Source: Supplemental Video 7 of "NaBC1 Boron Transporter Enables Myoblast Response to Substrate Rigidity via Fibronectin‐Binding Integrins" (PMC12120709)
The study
The authors grow mouse C2C12 myoblasts on polyacrylamide hydrogels of three stiffnesses (soft 0.5 kPa, medium 9 kPa, rigid 35 kPa) coated with an adhesion protein. They add soluble boron (borax, 0, 0.59 or 1.47 mM) to stimulate NaBC1, and test how the cells respond to stiffness.

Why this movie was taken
It is one of nine live recordings cited for the actin flow measurements, most likely on fibronectin-coated gels. The caption gives only the number, so the gel stiffness and boron dose of this cell are not certain. Cells express LifeAct, a fluorescent reporter that binds filamentous actin (LifeAct-GFP in the methods), shown here in grey. Single panel, confocal microscope, 40x oil objective, about 24 h after seeding. One frame every 2 s for about 4 min; the printed clock runs from 00m00s to 03m58s. Scale bar 20 µm.

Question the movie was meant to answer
Does labelled actin near the cell edge move over these minutes, and if so in which direction and how fast?

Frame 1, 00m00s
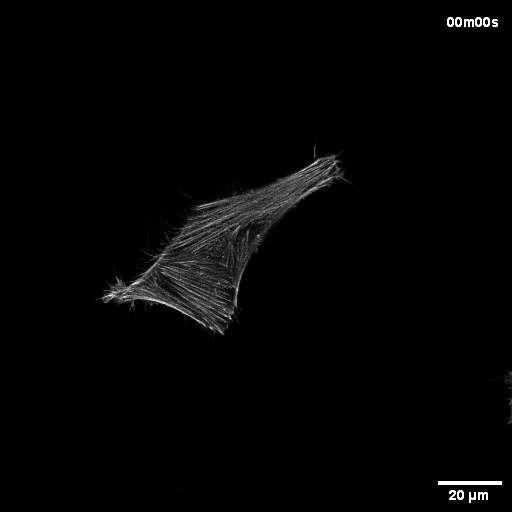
This C2C12 myoblast is spread and apparently under tension, pulling on its gel through a few anchored corners. LifeAct marks its filamentous actin: parallel stress fibres run along the long arm and converge at its tip, while a second set fans across the body to a blunt corner. Between corners, the edges bow inward and carry bright actin cables, the shape expected when contractile bundles pull against local anchors. Those anchors are probably integrin adhesions on fibronectin, but neither adhesions nor myosin is labelled.

In other adherent cells, actin assembles at the edge and is driven rearward by membrane resistance and myosin II pulling. Integrins, talin and vinculin act as a clutch: when they grip, flow slows and force passes to the substrate. Stiffness changes how this clutch loads, and the study asks whether boron-stimulated NaBC1 alters that response. This cell's gel and dose are uncertain.

The cell spans about 85 µm and shows no broad, sheet-like lamellipodium; thin actin spikes, either filopodia or retraction fibres, project from the tips and the outer flank. Any edge flow may therefore be confined to narrow zones at the corners. One frame gives architecture only; direction and speed need actin features tracked over the coming minutes.

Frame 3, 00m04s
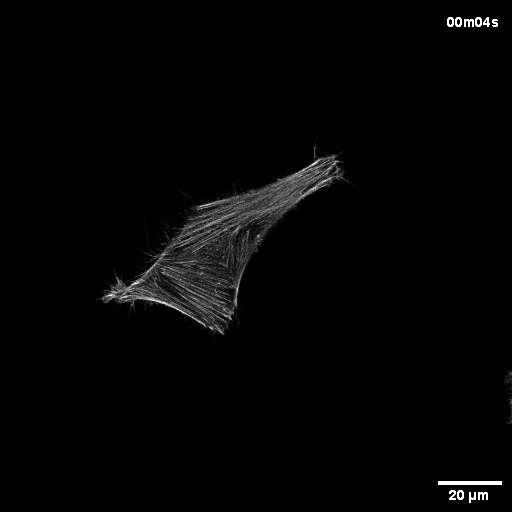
The myoblast holds its contractile framework steady over these 4 s: the stress fibres, the cables along the inward-bowed edges and the corners where fibres converge all keep their positions, and the spike beside the long arm's tip persists. This is expected if myosin pull is balanced by anchorage to the gel, because stress fibres usually remodel over minutes. The stillness does not show that the fibres are relaxed, since a loaded, balanced bundle would look the same.

It also does not rule out edge flow. In other adherent cells, actin still moves rearward at about 0.6–1.2 µm per minute over mature adhesions and faster in lamellipodia (PMC10733299). Four seconds of flow at up to 3 µm per minute would carry it 0.2 µm at most, below the roughly 0.3 µm detail this recording resolves. The small actin spots between fibres vary from frame to frame, but they cannot yet be told from noise or slight focus changes, so they give no direction or speed.

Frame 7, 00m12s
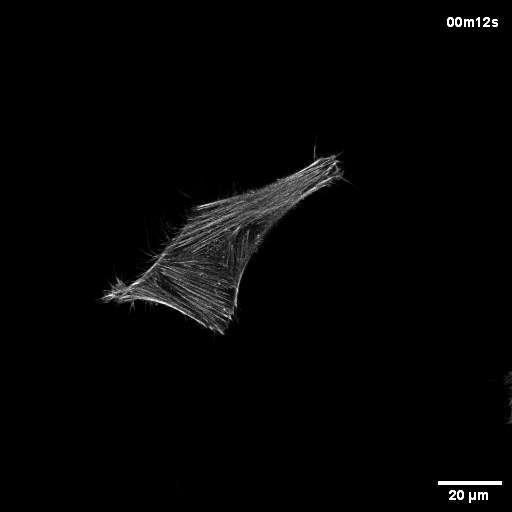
The myoblast keeps its tension balanced: over these 8 s the fibre fans, the edge cables and the three corners hold their positions, and no spike clearly grows or retracts. If the corners were slipping under myosin pull, or the gel were yielding quickly, fibre ends should creep inward together, and none visibly do. The adhesions there are therefore probably holding for now, though very slow slippage would be missed.

One point from the last note can be refined. A few actin spots beside the inward-bowed edge reappear at nearly the same place throughout, so these are probably real structures, perhaps endocytic patches or small actin clusters, while the finer speckle still flickers. Over the 12 s so far, flow at 3 µm per minute would carry a feature about 0.6 µm, a shift just large enough to see. The persistent fibres and spots show none, but they may not belong to the flowing actin at the edge, whose speed remains unmeasured.

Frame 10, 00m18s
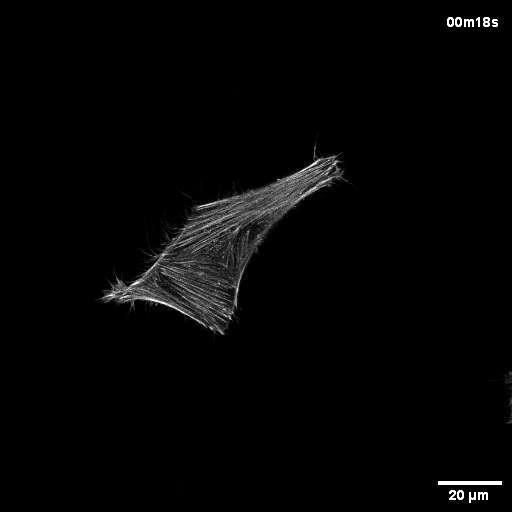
The myoblast still holds a force balance: its stress fibres, edge cables and all three corners keep their positions. Over the 18 s so far, the fibre ends at the blunt corner have moved by no more than about 0.1 µm, so any inward slip there is probably below about 0.3 µm per minute. That fits adhesions that grip, but it limits the movement of the bundles only; a thinner actin network could still flow past them.

The upright spike near the long arm's tip now shows a very faint outer stretch, roughly 2.5 µm long, beyond its brighter shaft. Actin may be extending along a filopodium, but the whole cell has also brightened by about 20% since the start, which fits a slow shift into better focus and could simply reveal a stretch that was already there. The small spots between the fibres keep nearly the same brightness as at 12 s and none drifts, so edge flow remains unmeasured.

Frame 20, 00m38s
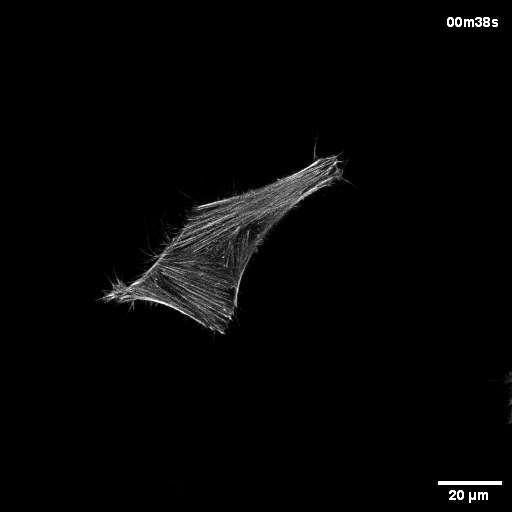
The myoblast keeps its pull and its anchorage in balance while thin actin begins to change. The fibre fans, edge cables and all three corners hold their places for another 20 s. Fibre ends at the blunt corner remain within about 0.1 µm of where they started, so over 38 s any steady inward slip is probably below about 0.2 µm per minute. The adhesions there are therefore either gripping firmly or slipping very slowly. A stationary bundle does not show that the clutch is stopping actin flow, because a thinner network could still move past it.

Two small actin foci are brightening in place, one in the centre of the body and one near the narrow corner, probably as actin assembles there. At the narrow corner, one spike of the tuft also lengthens outward by about 1 µm. The flank spikes are brighter than at the start, while the neighbouring cell at the field's margin is slightly dimmer. Uniform bleaching cannot produce both, though a small tilt or focus change could. No edge feature yet drifts consistently inward, so flow there remains unmeasured.

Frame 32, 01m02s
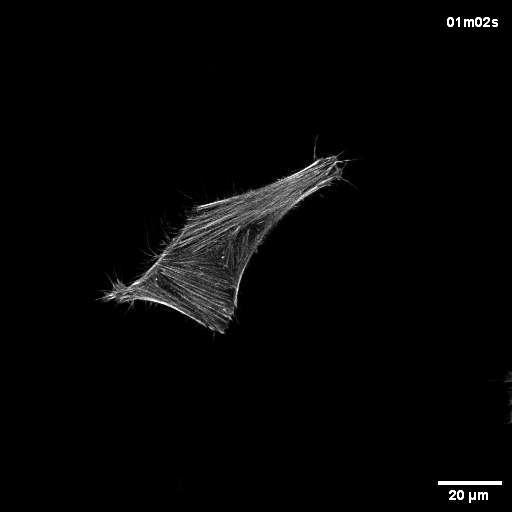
The myoblast now extends a thin actin spike outward from the tip of its long arm, while its contractile framework holds. The spike lengthens by roughly 3 µm, mostly between about 46 and 54 s, then keeps its length. It is probably a filopodium, built by actin assembly at its tip; in other cells filopodia probe the substrate this way. More than 10 µm per minute is fast for such growth, since myosin X-induced filopodia in another study averaged about 3 µm per minute (PMC5651867). An existing spike may therefore have tilted into the focal plane. Its lengthening is not a measure of rearward flow.

The two actin foci, central and near the narrow corner, brighten further without drifting, so bleaching cannot explain them; local assembly or movement into focus could. Fibre ends at the blunt corner stay within about 0.1 µm of their starting places, lowering the limit on steady slip to roughly 0.1 µm per minute over 62 s.

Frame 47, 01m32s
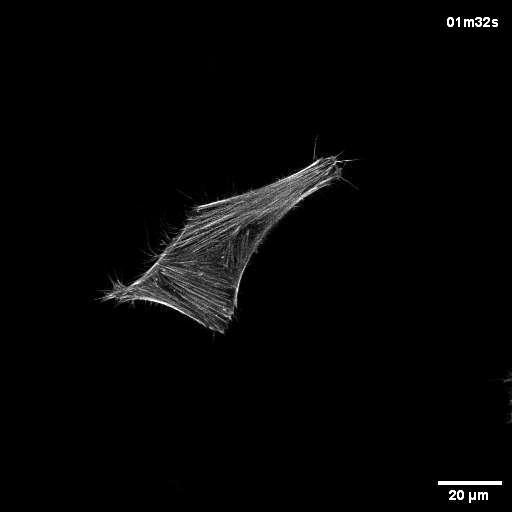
The myoblast keeps its contractile framework anchored while thin actin inside it and at the narrow corner is remodelled. The two foci that had brightened stay bright until about 1m20s, and both then lose roughly a quarter or more of their peak by 1m32s, fading in place. Neighbouring foci and fibres do not dim with them, so uniform bleaching or a shift of the whole cell out of focus is less likely, and local actin disassembly is favoured. That could be at endocytic sites or on vesicles, but no membrane or endocytic marker is present to decide, and a spot could also leave the focal plane by itself.

The dense tuft of actin at the narrow corner is thinning, although the body has become brighter, while the corner's outermost tip stays put. Filopodia there may be disassembling or merging. The outward spike at the long arm's tip neither clearly grows nor withdraws. Fibre ends at the blunt corner remain within about 0.1 µm, so over 92 s any steady slip there is probably below about 0.07 µm per minute. The bundles thus look firmly held, but flow of a finer actin network at the edge remains unmeasured.

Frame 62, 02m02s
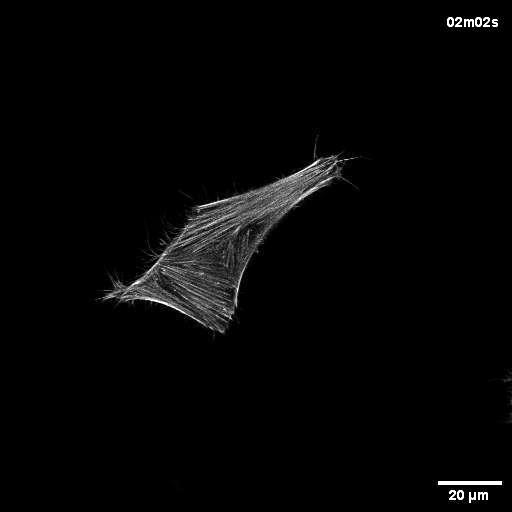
The myoblast probes again from the tip of its long arm while its contractile framework stays anchored. The outward spike there, almost unchanged until about 1m42s, reaches roughly 3 µm farther by 2m02s and shifts slightly in angle. Extension now looks episodic, as in filopodia that alternate tip assembly with pauses. The new distal part is faint, however, and the spike has swung, so a flexible shaft tilting into focus could account for some or all of the gain.

Inside the cell, actin foci change separately. The first two continue to dim in place, consistent with local disassembly rather than transport. Two other sites brighten: one where stress fibres converge, about 3 µm from the fading focus near the narrow corner, and one in the dark strip between the fibres and the lower edge cable. The tuft at the narrow corner goes on thinning, and one of its remaining spikes is now a few micrometres longer than at the start. Fibre ends at the blunt corner still lie within about 0.1 µm of their starting places, so over 122 s steady slip is probably below about 0.05 µm per minute. The cell can thus rearrange thin actin without visibly moving its load-bearing bundles.

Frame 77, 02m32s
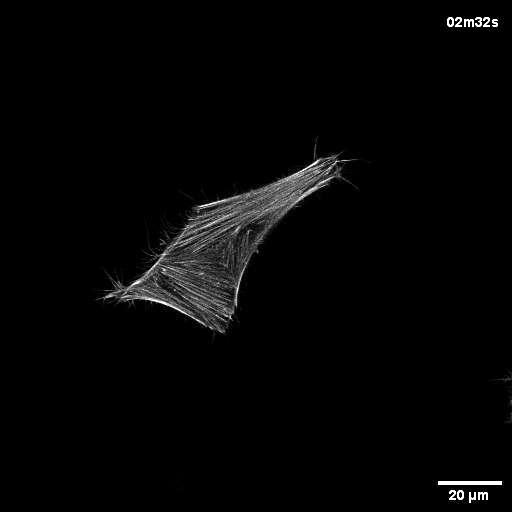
The myoblast keeps its load-bearing fibres anchored while its small actin foci and thin spikes keep changing. The focus that brightened by 2m02s where the fibres converge near the narrow corner stays bright, as does the one in the dark strip. The focus that had faded beside the narrow corner lies about 3 µm away and has not recovered, so these are separate sites with their own timing rather than one site reused. They could be endocytic or adhesion-linked actin; a vesicle moving through focus could look similar, but a shift of the whole cell is less likely because nearby fibres stay sharp.

At the long arm's tip, the upright spike loses about 2–3 µm of its very faint distal part, and the outward one loses most of the faint extension it had gained. Both fit filopodia that retract or tilt, although such weak ends could also fade below detection. At the narrow corner the tuft is sparser, and its longest spike now reaches farther outward.

Fibre ends at the blunt corner remain within about 0.1 µm, putting any steady slip over 152 s below roughly 0.05 µm per minute. The foci do not drift inward either, but they lie inside the cell and cannot report edge flow.

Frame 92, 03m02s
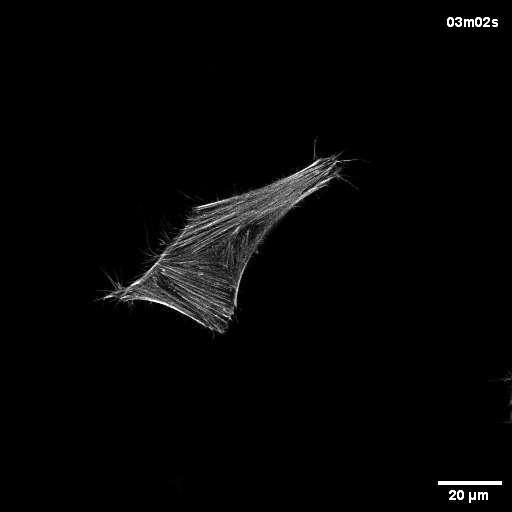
The myoblast stays in its anchored, tension-balanced state, and the spikes at its long arm are quieter than before. The fibre fans, edge cables and corners keep their positions, and the long-arm spikes neither clearly lengthen nor withdraw, so the probing seen there has paused. The narrow corner's tuft, in contrast, continues to thin slowly, leaving a few straight spikes splayed from a fixed tip. Fibre ends at the blunt corner have shifted by less than about 0.2 µm, part of it shared by the whole cell, so any steady slip over 182 s is probably below about 0.07 µm per minute. The adhesions and gel are probably carrying the load with almost no net yielding.

The actin focus where fibres converge near the narrow corner stays bright in place, about a minute after it brightened. Such persistence makes one brief endocytic burst less likely and favours a longer-lived site, perhaps an actin focus beside an adhesion; without a second marker, this is a guess. The first central focus has meanwhile sunk into the background, and the one in the dark strip is dimming. None is carried inward, so nearby bulk flow, if any, does not move them. Flow of finer actin at the edge remains unmeasured.

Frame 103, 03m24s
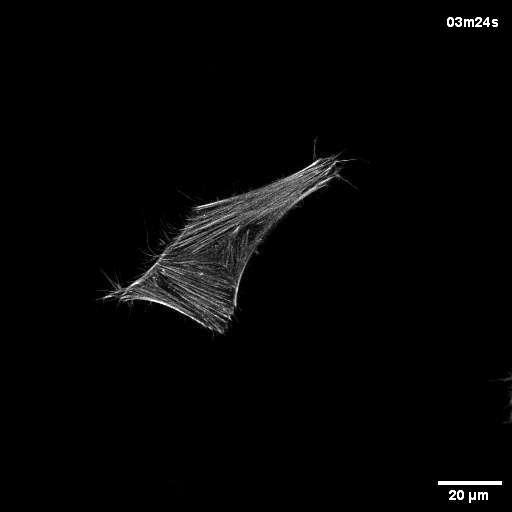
The myoblast remains anchored under apparent tension, with little remodelling beyond small actin foci and thin spikes. The fibre fans, edge cables and all three corners keep their places. Fibre ends at the blunt corner stay within about 0.2 µm of their starting positions, part of that shared by the whole cell, so any steady slip over 204 s is probably below about 0.06 µm per minute.

The focus where fibres converge near the narrow corner persists, now more than a minute after it brightened, which further favours a long-lived site over a single endocytic burst. A second long-lived focus in the middle of the fan has been present from the start and is now its most distinct spot, having brightened slowly. It lies about 9 µm from the central focus that faded, so that one has not returned. Different sites thus seem to differ in how long they hold actin: some for about a minute, others for minutes. The focus in the dark strip continues to fade.

At the long arm's tip, the outward spike's distal part is fainter, but its shaft shows no clear retraction. No focus drifts inward, and fine edge flow remains unmeasured.

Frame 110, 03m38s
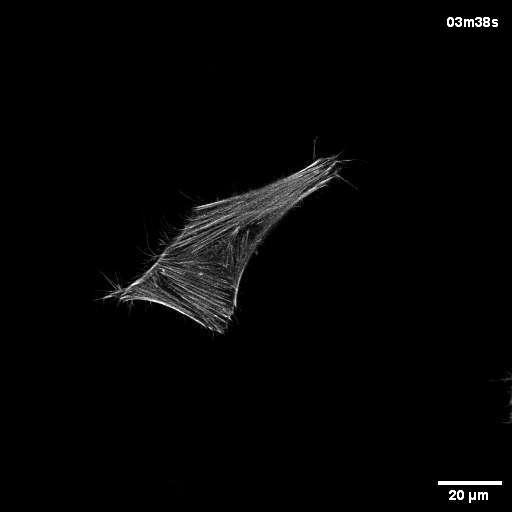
The myoblast changes little over these 14 s: the stress fibres, edge cables and all three corners hold their positions, so myosin pull and anchorage still appear balanced. Fibre ends at the blunt corner remain within about 0.2 µm of where they began, which keeps the limit on steady slip near 0.06 µm per minute over 218 s.

The two long-lived actin foci, one where fibres converge near the narrow corner and one in the middle of the fan, stay distinct and in place. The weaker focus beside the narrow corner, which had partly recovered by about 3m20s, fades again. This adds to the case for fixed sites whose actin content varies, rather than structures carried by a flow.

The outer flank keeps its thin spikes, some of them curved. A taut retraction fibre would be straight, so the curved ones are probably slack or free along part of their length, but this does not settle how they formed. The outward spike at the long arm's tip stays faint distally without clear retraction. Fine edge flow remains unmeasured.

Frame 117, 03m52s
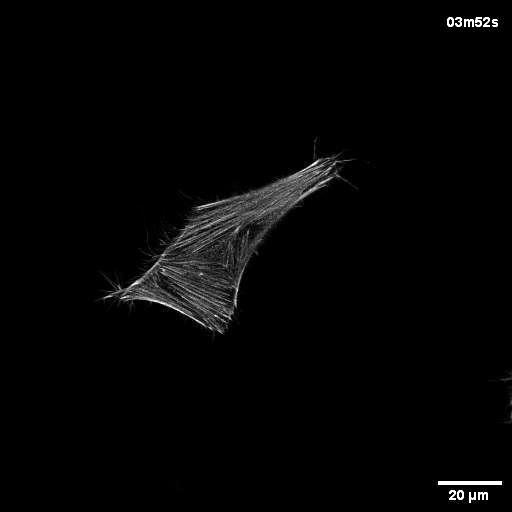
The myoblast ends this stretch as it began, with its contractile framework anchored: the fibre fans, edge cables and all three corners show no visible movement over these 14 s. Fibre ends at the blunt corner remain within about 0.2 µm of their starting places, so over 232 s any steady slip is probably below about 0.05 µm per minute. The two long-lived actin foci, in the middle of the fan and at the fibre convergence near the narrow corner, stay distinct and in place. The second sits where stress fibres end, as an adhesion-linked actin site might, though no adhesion marker confirms this. The whole cell dims slightly, so small losses of brightness now could be focus or bleaching.

Across almost 4 minutes, the cell has varied its small foci and thin spikes and thinned the tuft at its narrow corner, while its load-bearing bundles stayed put. That suggests strong anchorage, but cannot reveal whether stiffness or NaBC1 causes it. Slow or faint actin flow at the edge is still unresolved.

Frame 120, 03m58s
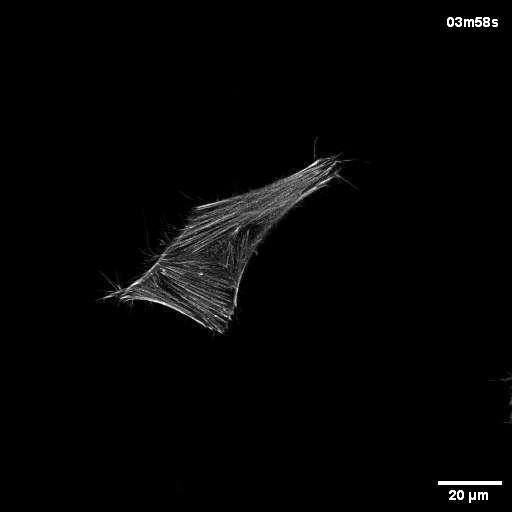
The myoblast finishes the recording still anchored and apparently under tension, with no visible remodelling over these last 6 s. Its fibre fans, edge cables, three corners and thin spikes all keep their places. Fibre ends at the blunt corner remain within about 0.2 µm of where they began, so the limit on steady slip over 238 s is near 0.05 µm per minute. Both long-lived actin foci also stay in place.

On the movie's question, the load-bearing bundles show no directional movement. The clearest net change near an edge is at the narrow corner, where the dense tuft has thinned and its rim lies about 1 µm farther inward than at the start, although spikes there also swung and grew outward. That mixture looks like filopodial loss and rearrangement rather than a steady stream of actin. Elsewhere along the edge no feature travels inward; flow carrying moderately bright clumps at about 2 µm per minute should have shown, but a faint, uniform network could still pass unseen. The stillness fits a well-engaged clutch without proving it, and this single cell, of uncertain gel and dose, cannot show what boron or stiffness contributes.

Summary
This C2C12 myoblast appears to hold itself under tension. LifeAct marks stress fibres running along the long arm and fanning to a blunt corner, with actin cables along inward-bowed edges. Myosin II probably pulls on these bundles while integrin adhesions resist at the corners, though neither is labelled. In other adherent cells, gripping adhesions act as a clutch that slows rearward actin flow and passes force to the substrate.

From 00m00s to 03m58s the bundles and all three corners held their places, so pull and anchorage stayed close to balance. Remodelling was confined to thinner actin. The dense tuft at the narrow corner thinned steadily from about 30 s, leaving a few straight spikes, one of which had lengthened by about 3 µm. An outward spike at the long arm's tip lengthened at about 46–54 s and again by 2m02s, by growth or by tilting into focus, and lost most of the second gain by 2m32s. Two internal actin foci brightened by 1m02s and dimmed after about 1m20s. Other foci, at different places, brightened by 2m02s or were present throughout. None drifted.

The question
The movie answers partly. Load-bearing actin near the edge shows no directional movement: between 00m00s and 03m58s, fibre ends at the blunt corner stay within about 0.2 µm, part of it shared by the whole cell, so steady net slip is probably below about 0.05 µm per minute.

At the narrow corner, the rim of the tuft receded by about 1 µm between about 20 s and 2m40s, roughly 0.4 µm per minute inward. Spikes there also swung and grew outward, so this is probably loss and rearrangement of filopodia and not a measured flow. Along the other edges, kymographs show no inward streaks. Moderately bright clumps moving at about 2 µm per minute would have been detected; fainter ones would not in every zone, so finer flow has no direction or speed here. In 3T3 fibroblasts on gels, fast flow occupies mainly the outer micrometre of the edge, and it was imaged with sparse labelling soon after plating to avoid well-developed stress fibres (PMC11090405). This densely labelled, stress-fibre-rich cell is therefore a hard case. Still bundles fit an engaged clutch, but one cell of uncertain gel and dose cannot show an effect of boron or stiffness.

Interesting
1. The internal actin foci stay at fixed places but differ in lifetime: one central focus was bright for about a minute and vanished, while one where fibres converge and one in the middle of the fan lasted for minutes. The short-lived kind could be endocytic sites, and the persistent kind could be clathrin plaques, which associate with actin and adhesion machinery in other cells (PMC5511353), or adhesion-linked foci. I am fairly sure of the timings but unsure what the foci are; focus movements could contribute. Imaging LifeAct with clathrin and paxillin markers in a z-stack would test this.

2. The narrow corner's dense tuft loses over a third of its brightness by 03m24s while the cell body brightens, yet its outermost tip does not move. The corner may be losing or bundling filopodia while its anchorage holds. Bleaching alone does not explain it, though a local change in focus could. A membrane marker and fascin or myosin X labelling would separate these.

3. Thin spikes vary while bundles stay still, so probing and load-bearing may be controlled separately. This is a guess from one cell. Formin inhibition and, separately, low-dose myosin inhibition, with traction force measurement, would show whether one can change without the other.

